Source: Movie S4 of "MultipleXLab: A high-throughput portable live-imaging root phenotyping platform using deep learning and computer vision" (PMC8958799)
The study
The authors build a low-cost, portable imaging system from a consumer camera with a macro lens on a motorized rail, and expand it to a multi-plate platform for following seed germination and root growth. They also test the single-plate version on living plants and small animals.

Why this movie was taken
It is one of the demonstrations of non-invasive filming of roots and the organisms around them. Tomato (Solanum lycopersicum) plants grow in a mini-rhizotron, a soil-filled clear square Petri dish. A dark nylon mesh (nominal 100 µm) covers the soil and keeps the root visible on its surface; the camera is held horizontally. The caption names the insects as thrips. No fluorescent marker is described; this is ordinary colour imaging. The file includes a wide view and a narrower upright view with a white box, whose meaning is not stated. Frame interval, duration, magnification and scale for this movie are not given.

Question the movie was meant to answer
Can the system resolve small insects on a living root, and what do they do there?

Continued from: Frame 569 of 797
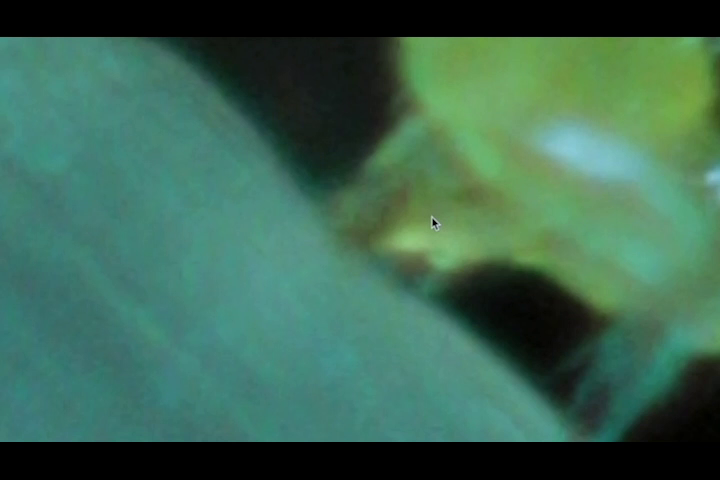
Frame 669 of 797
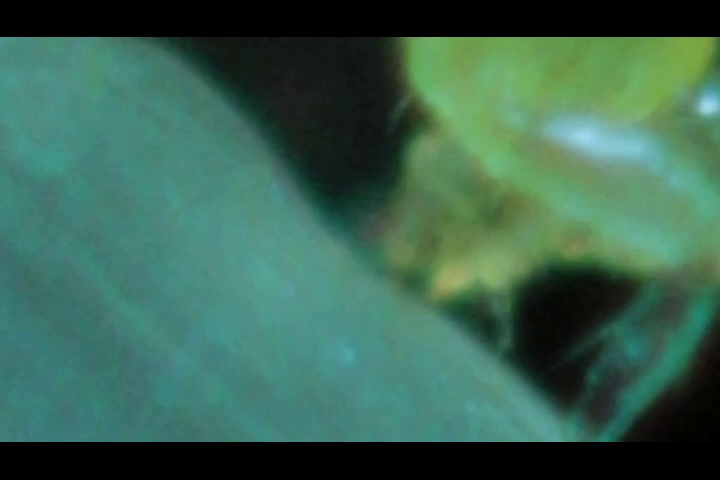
The larva shifts its mouth cone forward along the root, toward the foreleg planted ahead of it, and then settles. The cone's tip and palp travel together and the gap ahead of them moves too, while the root's edge stays put, so changing focus alone does not explain it. The shift is not one clean slide: the cone moves forward by roughly half its own width, slips part of the way back and comes forward again, with the head rocking as it goes. The head then lifts, the space beneath it opens, and for the rest of the interval head and cone hardly move.

The larva is probably adjusting its feeding site or angle. In other thrips, palps on the cone carry touch and chemical sensors, and a slender, palp-like projection now reaches toward the epidermis. Deeply inserted stylets should resist such sliding, so they were probably withdrawn or shallow, though cone and root cells can flex. The quiet phase that follows could be sap uptake or rest.

The vacated contact shows no visible puncture or emptied cells, and the sharper speck on the root comes from focus, so ingestion remains unproven. The earlier contact of cone and root was therefore only temporary.

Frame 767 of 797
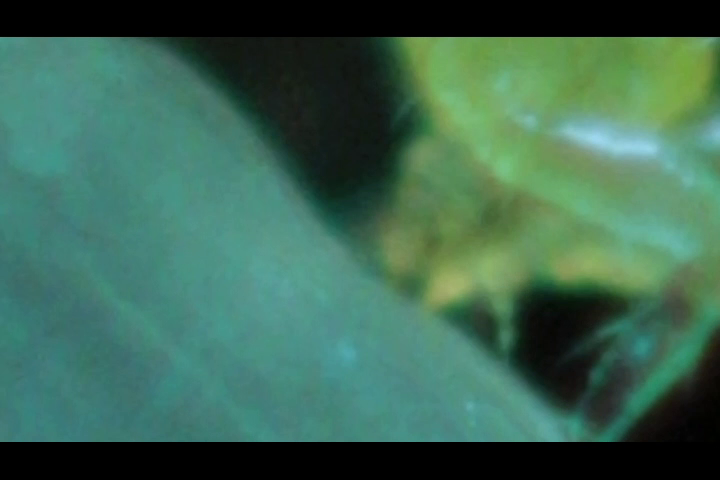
The larva rocks its head again over the mouth cone at its new contact, so the shift probably led to renewed probing or piercing there. The head first tilts slightly and returns, and holds. The front of the cone and its palp then jerk back and come forward again within a few frames, and the head tilts further and stays tilted in the last views. In this larger movement, the front of the head sinks toward the root and the open space beneath it loses about a fifth of its height, while the back of the head draws slightly away. The cone's tip ends at the same contact on the epidermis, so the head turns about that point rather than moving on along the root as before.

Repeated rocking over a second contact strengthens the case for stylet work, as in the nodding of other thrips, although testing the surface remains possible. The slender palp keeps reaching toward the epidermis and probably senses it; its clearer outline may be only focus.

The adjoining root cells show no collapse or silvery patch, and neither stylets nor moving sap can be seen. Piercing is therefore probable, but ingestion remains unproven.

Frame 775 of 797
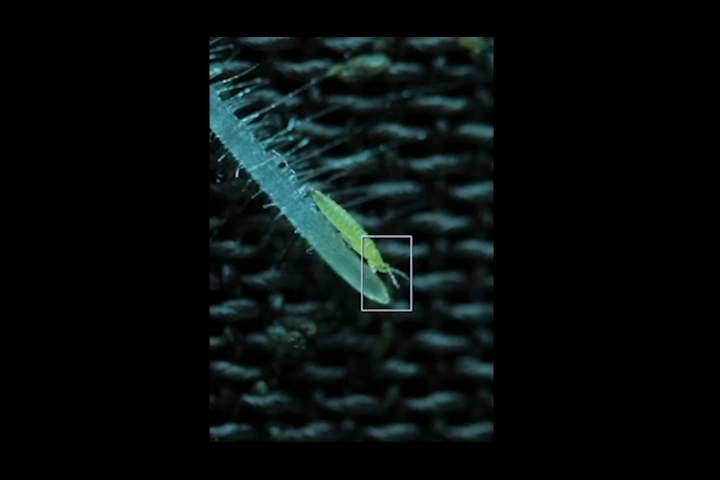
The larva is probably working its mouthparts on young tissue just behind the root tip. Before the view changes, the slender palp swings back toward the cone and closes the small gap between them, while the cone's tip stays on the epidermis. This fits the palp touching and testing the surface around a fixed contact, and is not itself a sign of piercing.

The upright view then shows a larva, probably the same one, lying along the root with its abdomen where the long hairs end and its head about a third of a body length from a rounded, hairless tip. On the opposite flank the hairs shorten and disappear toward that tip, as expected where epidermal cells have not yet grown hairs. This makes young epidermis a better explanation than the hair loss or hiding favoured earlier.

Elongating root cells generally have thin, extensible walls, which may make them easier to pierce. The tip looks intact, without visible bending or scarring, so damage and sap uptake remain unshown.

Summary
Times are frame numbers, because no interval is given. A tomato root carries absorptive hairs along its mature stretch and ends in a hairless young tip. The insect is probably a wingless thrips larva: it grips with its legs, samples with its antennae and meets the epidermis with a backward-slanting mouth cone. It pivots and probes, then edges outward over the mesh (1–47). Seen back on the root, it pauses (73), curls one antenna beneath its head (83) and crawls briefly forward (105). The wide view places it on a long, hairy root (119–155). After cuts, a larva, perhaps another individual, braces with its head down, lifting and dipping the head a few times (199–285). Close views show the probable mouth cone on the epidermis (345–435), with a foreleg planted ahead of it. The head rocks over the cone repeatedly, most deeply near 531, goes quiet (569), shifts the cone forward in fits (569–611), settles, and rocks again (745–767). In other thrips, such nodding drives the mandible into a cell before the maxillary stylets take up sap. The upright view places a larva, probably the same one, beside the root tip (775). No root damage became visible.

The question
The movie answers the first half clearly and the second partly. It resolves the insect's body segments, bristles, eye, antennae and probable mouth cone (345, 435, 569). It also shows what larvae do: stand braced, sample with the antennae (27, 305), walk a little (47, 105), and rock the head over the cone at two successive contacts (415–531, 767). Piercing of the epidermis is therefore probable. Feeding is not proven, because the stylets, moving sap and emptied cells are never seen; elsewhere, thrips that empty epidermal cells leave silvery scars (PMC7918583). The cuts and unknown frame interval also prevent certainty that one individual was followed, or any measure of how long each behaviour lasted.

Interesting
1. The larva works at smooth epidermis near the root tip (775), although hairy root is plentiful. Thin-walled young cells may be easier to pierce or reach. The position is clear, but preference is uncertain from so few insects. Mapping many larvae against distance from the tip, on growing and arrested roots, would test it.

2. The cone moves forward, slips back and moves forward again (569–611), then rocking resumes (767), while no silvery patch appears. The larva may taste or pierce briefly before moving on. The movement is fairly certain, its purpose is not. Timed filming, followed by staining for dead cells and sectioning the contact sites for stylet tracks, would separate tasting from feeding.

3. Long hairs begin only about one larval body length from the tip, and farther back on one flank than the other (775). Growth may be slow, or the hairs damaged or unevenly exposed to moisture. The cause is uncertain. Tracking elongation and new hairs with and without larvae would test it.

